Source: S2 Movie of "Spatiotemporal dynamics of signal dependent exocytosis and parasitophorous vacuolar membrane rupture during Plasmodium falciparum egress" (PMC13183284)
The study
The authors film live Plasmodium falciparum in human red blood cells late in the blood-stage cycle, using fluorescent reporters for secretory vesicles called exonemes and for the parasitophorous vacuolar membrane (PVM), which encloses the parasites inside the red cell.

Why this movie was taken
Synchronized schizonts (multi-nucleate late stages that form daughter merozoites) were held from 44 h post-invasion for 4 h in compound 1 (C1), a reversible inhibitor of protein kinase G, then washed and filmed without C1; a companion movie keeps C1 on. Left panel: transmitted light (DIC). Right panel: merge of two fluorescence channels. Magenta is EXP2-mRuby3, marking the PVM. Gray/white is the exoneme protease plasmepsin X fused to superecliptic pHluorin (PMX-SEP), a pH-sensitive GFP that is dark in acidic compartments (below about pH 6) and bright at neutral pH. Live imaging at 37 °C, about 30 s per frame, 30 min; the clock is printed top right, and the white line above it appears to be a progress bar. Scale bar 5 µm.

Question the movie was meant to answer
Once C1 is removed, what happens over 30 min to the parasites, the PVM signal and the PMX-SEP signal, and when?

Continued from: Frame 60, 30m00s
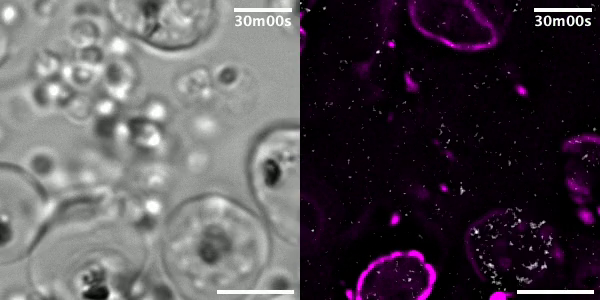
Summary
In segmented schizonts, merozoites surround a pigment-bearing residual body, enclosed by the PVM and then the red cell membrane. Other work shows that PKG drives exoneme discharge, which activates the SUB1 pathway that opens these membranes from inside out. Bright PMX-SEP puncta, almost absent from schizonts kept in C1, were already present in the first frame and grew stronger over the next minutes, so exoneme secretion had probably begun by then. The PVMs nevertheless stayed closed for more than nine minutes. The uppermost PVM opened by 10m00s, when its EXP2 and PMX-SEP fell sharply, and its merozoites burst out at 10m30s. The middle PVM opened on one side by 12m30s, and its merozoites were dispersing by 13m00s. A third host cell stayed round from 16m00s and had ruptured by 18m00s. The lower schizont's PVM widened at 27m00s and had a clear gap by 28m30s, but its red cell was still intact at 30m00s. Abandoned PVMs collapsed into folded strands and scraps. Several neighbours, probably younger, kept continuous PVMs and little PMX-SEP. No invasion was visible.

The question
After C1 removal, three schizonts egressed at about 10.5, 13 and 18 min of filming and a fourth was part-way at 30 min. The order was secretion, PVM opening, then red cell rupture. PMX-SEP puncta were present from the start and roughly doubled or more in the upper two schizonts between 0m30s and 3m30s, about six minutes or more before any PVM opened. EXP2 then collapsed within 30 s while merozoites were still held (10m00s, 12m30s), and release followed within about a minute; 28m30s–30m00s shows an open PVM inside an intact red cell. PMX-SEP dropped around each opening, probably as released cargo dispersed, though scattering and focus contribute. In the companion movie with C1 kept on, schizonts stayed enclosed for the recording with only sparse, faint PMX-SEP, supporting dependence on C1 removal. The start of secretion was missed, because puncta were already lit and the delay between washout and filming is not stated. pHluorin also cannot separate fusion from neutralisation before fusion.

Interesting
1. Secreted PMX-SEP stays in puncta, without a diffuse vacuolar glow, for at least ten minutes. Cargo may remain at fusion sites, bind membrane, or be trapped in narrow clefts; some vesicles may be neutral but unfused. Confidence is high for the punctate pattern, low for its cause. A pH-insensitive tag on PMX, super-resolution imaging with a merozoite surface marker, and photobleaching recovery would test it.

2. Secretion starts long before the PVM opens, by about 10 min in the uppermost schizont and over 25 min in the lower one. Exoneme discharge may therefore be necessary but not the timing step, which could depend on accumulated SUB1 activity or schizont maturity. Confidence is moderate. Imaging a SUB1 activity sensor alongside PMX-SEP, and blocking SUB1 after puncta appear, would test it.

3. PVM loss appears one-sided in the middle and lower schizonts, and discarded PVM curls. One local opening might spread through membrane tension or curvature; faster recordings in this study also show single-site rupture. Confidence is moderate to high for asymmetry, low for mechanism. Fast volumetric imaging, with SUB1 inhibition, would locate the first opening.

